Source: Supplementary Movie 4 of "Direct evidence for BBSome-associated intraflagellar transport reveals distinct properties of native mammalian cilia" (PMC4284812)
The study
The authors use adenovirus to express fluorescently tagged proteins in olfactory sensory neurons of mice and image the cilia live in freshly dissected olfactory tissue. They study cilia organisation, intraflagellar transport (IFT, motor-driven transport along ciliary microtubules) and cargo proteins. Each neuron has a dendritic knob at the tissue surface from which many cilia project.

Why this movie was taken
It examines components of the BBSome, a complex of proteins linked to Bardet-Biedl syndrome. Two panels, labelled in the frames: BBS2:GFP (top) and BBS4:GFP (bottom). Greyscale shows GFP signal only; there is no separate cilia marker. Virus was given intranasally to pups at P7-P9 and tissue imaged at P19 or later, face down at 35 °C, by TIRF microscopy (which favours signal near the coverslip). The methods give 200 ms exposures and capture at 5-10 Hz; the exact frame interval and playback rate of this 200-frame file are not stated. A scale bar is drawn at lower left, but its length is not given.

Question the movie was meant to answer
Where is each tagged protein seen in these neurons, and how does its signal behave over time?

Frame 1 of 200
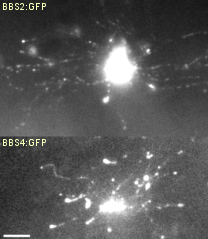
Each panel shows the tip of a mouse olfactory sensory neuron: a dendritic knob that sends cilia out across the tissue surface, where odorant receptors and their signalling proteins meet inhaled odours. Cilia make no protein of their own, so kinesin motors carry IFT trains outward from basal bodies in the knob, and dynein brings them back. In other ciliated cells the BBSome, a complex of eight proteins including BBS2 and BBS4, rides these trains and links membrane proteins to them, notably for export. The experiment asks whether these two subunits enter the cilia and travel there.

Both already appear to be inside. The knob holds by far the largest pool, saturating the image, which probably combines protein gathered near the basal bodies with surplus from viral expression. From the knob, BBS2 extends in rows of small puncta along several long, thin paths, as expected of particles in cilia, although no separate marker outlines these. BBS4 also forms puncta, but more of it sits in large bulbs, several at the outer ends of short tails, suggesting build-up at ciliary tips or swellings. BBS2 has a few such bulbs near its knob. One frame cannot separate moving trains from stalled material; the puncta's motion will test that.

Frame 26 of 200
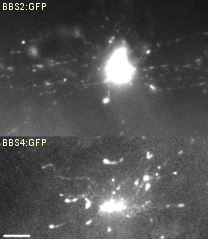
Both subunits are already being carried along cilia, and BBS2 travels both ways. Its puncta run in single file along thin paths while the knob, the bulb below it and a few sharp spots stay put apart from a slow shared drift. Most move outward: on one cilium beyond the bright spot beside the knob, a bright punctum advances just over half a scale bar. On a sparse cilium slanting away below the knob, another moves about a quarter of a bar toward the knob. Steady, opposed runs past parked spots fit kinesin moving material outward and dynein bringing it back, not tissue drift.

BBS4 is more parked, as most bulbs barely shift. Its mobile part shows between them. On the long, bent path, a dense stretch resolves into two puncta: the outer advances outward about half a scale bar while the inner lingers near the bend. Beside the uppermost bulb, a punctum moves about 0.2 of a bar until it reaches the bulb's tail. If this cilium curves over from the knob, as faint signal along it suggests, that is outward delivery at a slower pace.

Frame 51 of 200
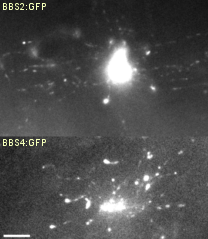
BBS4 now leaves the bend of the long, bent cilium as a second outward particle. The punctum that had lingered there advances almost 0.4 of a scale bar without reversing, while the one ahead keeps a similar pace. Neighbouring bulbs stay put, so tissue drift cannot explain it; kinesin-driven anterograde IFT trains probably can.

At the uppermost bulb, the approaching punctum merges with the tail, whose far end then draws closer to the bulb, as expected if delivered material joins the parked pool. Along the path on the opposite side of the knob, a new BBS4 punctum appears inside two that barely move, so mobile and parked protein seem to share one cilium.

BBS2 traffic is also resolvable. A bright group on the cilium beyond the spot beside the knob moves outward nearly half a bar. On a thin cilium far below the knob, a bright particle that had moved out breaks up, and a dimmer punctum heads back about a quarter of a bar toward the knob, probably carried by dynein. That could be an outbound train being split and reassembled for return, although two separate particles meeting would look similar.

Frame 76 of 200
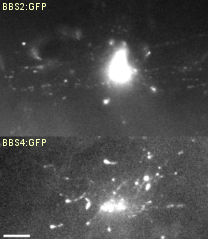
The train on the long, bent path has kept going, which strengthens the case for motor transport. The BBS4 punctum advances outward by about 0.4 of a scale bar, close to its previous pace, without visible pausing or reversing. Its neighbouring bulbs stay fixed. Such sustained, one-way travel fits kinesin-driven anterograde IFT far better than diffusion or a swaying cilium.

Other cargo seems to be reaching parked protein. Below and beyond the knob, a short BBS4 streak moves outward until it sits against the outlying bulb, forming its tail. On the opposite side, the innermost of three puncta disappears as the middle signal lengthens, probably because it caught up. Bulbs may therefore be fed from the knob, although nothing yet shows BBS4 leaving them again. The uppermost tail now barely shortens, so its earlier shrinkage has not continued.

BBS2 trains run both ways on one cilium. On the sparse path slanting away below the knob, a bright punctum moves outward by half a scale bar while a dimmer one moves inward by about 0.2, and the two meet by the end of the interval. A swaying cilium would carry both the same way, so opposed motors on one track are the better explanation. On the thin cilium far below the knob, the returning punctum reaches a parked spot.

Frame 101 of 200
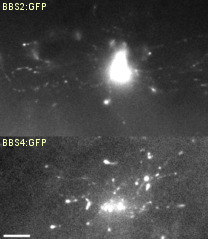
The long, bent cilium carries BBS4 in successive particles. The leading punctum continues outward by about a third of a scale bar, while another signal rounds the bend nearer the knob and follows it slightly more slowly. Fixed neighbouring bulbs make drift unlikely, so kinesin-driven anterograde IFT remains the best explanation. At this path's outer end, an extended streak condenses into one punctum, possibly protein gathering at the tip.

Feeding of parked pools also gains support. The tail of the outlying bulb below the knob mostly closes onto it, leaving a small punctum just behind, and beside the knob another bulb's long tail breaks into puncta lying closer to the bulb. On the opposite side, the outer two signals coalesce while fresh puncta occupy the path behind. No bulb clearly brightens, however, and no BBS4 is seen leaving for the knob; such traffic could be too dim to detect.

BBS2 trains that met on the slanting cilium below the knob now pass each other: the bright one moves on outward by half a scale bar, while the dim one creeps further inward. One fixed distal spot gains a short, knobward tail as puncta approach it from the knob side, so it too is being supplied.

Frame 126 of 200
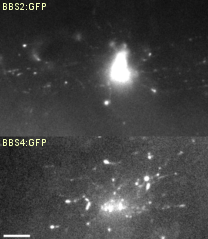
BBS4 keeps moving outward in several cilia. On the long, bent path, the following particle advances nearly half a scale bar from the bend, while the leader dims sharply at the path's next turn; faint signal creeping round that turn may be what remains of it. The outer-end punctum has spread into a dim streak, so the condensation I took as possible tip gathering did not last. Opposite, puncta creep outward behind the parked outermost signal, consistent with continued anterograde delivery.

Another delivery is under way toward the uppermost bulb. A streak near the paired bulbs rounds the top of an arching path and glides about a quarter of a bar along it toward the bulb. This path rises from the knob before curving over, so the streak is outbound even though it comes slightly closer to the knob in a straight line. The bulb's own tail thins and then lengthens again toward the knob side. On the outlying bulb below the knob, the small trailing punctum closes up and forms a tail.

BBS2 shows direction: a bright group moves outward past a fixed spot by about 0.4 of a bar, and puncta approaching the distal spot reach it as its tail disappears.

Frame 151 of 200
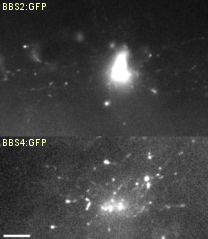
BBS4 now leaves parked pools as well as reaching them. At the uppermost bulb, a small punctum separates from the tail and moves nearly 0.2 of a scale bar back along the arching cilium, until it can no longer be told from the oncoming streak. At the outlying bulb below the knob, the tail stretches, detaches and moves about as far toward the knob while dimming. Both look like retrograde trains, probably dynein-driven, setting out from a tip or swelling; they are dimmer than most outbound particles, which explains why such traffic is easily missed.

Outward supply continues beside them. The following particle on the long, bent cilium travels almost half a scale bar farther, at the same pace as before, without reversing. The streak on the arching cilium advances more than a quarter of a bar toward the uppermost bulb.

BBS2 gives an equally clear return. On the sparse cilium slanting away below the knob, a lone punctum moves steadily inward by about a quarter of a bar, with no crowd to confuse it. Elsewhere BBS2 puncta continue outward, and the distal spot regains its knobward tail, probably through renewed delivery.

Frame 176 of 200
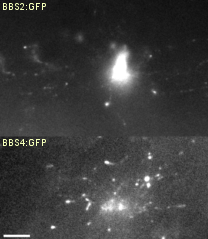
The supply of BBS4 reaches the ends of its cilia. On the long, bent path, the following particle covers the last stretch, about 0.6 of a scale bar, and arrives at the outer end, where signal becomes more compact. A third particle comes round the bend and moves outward by about 0.4 of a bar. Kinesin-driven trains thus keep following one another along one track. Beside the knob, another punctum creeps toward a parked bulb whose tail has shortened.

The streak on the arching cilium nears the uppermost bulb, stalls, and by the end has parted in two: one piece moves on toward the tail, which lengthens to meet it, while the other stays behind. The returning punctum had just met this streak, so the parting may be opposite trains disengaging; part of the cargo switching direction is the alternative.

BBS2 trains are plain here. Beyond the spot beside the knob, two puncta advance in single file by almost half a bar. Another travels from the knob down to the bulb below it, feeding a parked pool. On the slanting cilium, the lone returning punctum keeps moving inward, by roughly another quarter of a bar, as dynein-driven return would predict.

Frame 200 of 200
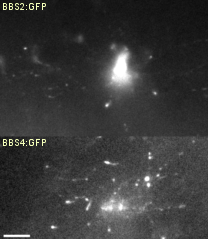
Both proteins are still moving both ways when the movie ends. On the arching BBS4 cilium, one piece of the divided streak joins the uppermost bulb's tail early in the interval, and the tail becomes one dense strand. The other, dimmer piece moves nearly 0.2 of a scale bar back along the path, away from the bulb. The bulb itself does not clearly brighten, as expected if some protein leaves while more arrives, although bleaching could hide a gain.

On the long, bent path, one BBS4 punctum moves away from the knob by about 0.4 of a scale bar while a second follows slowly, and signal at the outer end condenses into a single punctum after the previous arrival. The punctum nearing the parked bulb beside the knob advances another quarter. On the opposite side, an outer streak condenses as puncta occupy the path behind it.

Two BBS2 puncta beyond the spot beside the knob advance another half bar together, and on the cilium far below the knob a punctum travels outward up to and past a parked spot. The bulb below the knob gains a knobward streak, perhaps arriving cargo.

BBS2 and BBS4 thus both appear in cilia as parked pools linked by outward and inward traffic, the pattern expected of BBSomes riding IFT trains.

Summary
Olfactory neurons make ciliary protein in the cell body and deliver it through the dendritic knob. Kinesin motors then carry IFT trains out along the cilia, and dynein returns them. In other cells the BBSome rides these trains. BBS2 and BBS4 here sit in a very bright knob, in puncta along thin paths, and in parked spots or bulbs. Puncta of both proteins travel steadily outward throughout, in single file, mostly covering about 0.25-0.55 scale bar per 25 frames. On one long, bent BBS4 cilium, successive particles leave the bend and at least one reaches the outer end (about frame 176). Dimmer puncta travel inward, at about 0.2-0.35 scale bar per 25 frames: BBS2 on a cilium slanting below the knob (frames 5-100 and 126-180), and BBS4 leaving two bulbs (frames 121-158). Both proteins dim throughout, most likely by bleaching, and the BBS2 neuron drifts slowly as a whole, by less than a fifth of the scale bar. If every frame was kept at 5-10 Hz, the movie lasts 20-40 s.

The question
The movie answers it well for location and movement. Both proteins appear in the knob and in thin processes that are almost certainly cilia, although no marker confirms this (frame 1). Combining all frames turns the rows of puncta into continuous paths, one of which links the knob over an arch to the uppermost BBS4 bulb. Both proteins have parked and mobile pools: bulbs persist through frames 1, 101 and 200 while puncta move between them. Both move in both directions. BBS2 puncta moving out and in cross on one cilium around frame 76, which neither drift nor a swaying cilium can explain. Inward BBS4 is dimmer and shorter-ranged, so that evidence is weaker. No IFT marker is present here, so travel on IFT trains is inferred; in the study's companion movie of BBS4 with IFT88, the two signals largely share tracks in both directions. Speeds in real units cannot be calculated.

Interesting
BBS4 sits largely in bulbs, whereas BBS2 forms mainly rows of small puncta (frame 1), although both belong to one complex. Surplus BBS4 may accumulate outside complete BBSomes, or the two neurons may simply differ in expression. Confidence is low with one neuron each. Co-expressing both in different tags at matched low levels would test it.

BBS4 bulbs do not clearly brighten despite repeated deliveries. Material is seen leaving two of them (frames 121-158), so turnover is a good part of the answer, with bleaching and image saturation hiding any gain. Bleaching one bulb and watching recovery, with a membrane marker to show whether bulbs are tips or swellings, would measure the balance.

A BBS4 streak stalls short of the uppermost bulb and parts in two (frames 162-200), one piece joining the tail and one heading back. In Chlamydomonas, arriving trains split and mix at the tip before returning (PMC5662288). Here a returning punctum had just met the streak, so two trains passing is as likely as remodelling. Confidence is low. Photoactivating a single outbound train would tell.

The BBS4 knob resolves into several bright patches as its glare fades (frames 101-200). They could be clusters of basal bodies where BBSomes load, or overexpressed aggregates. Confidence is low. Co-imaging a basal-body marker such as centrin, and comparing with endogenously tagged BBS4, would tell.

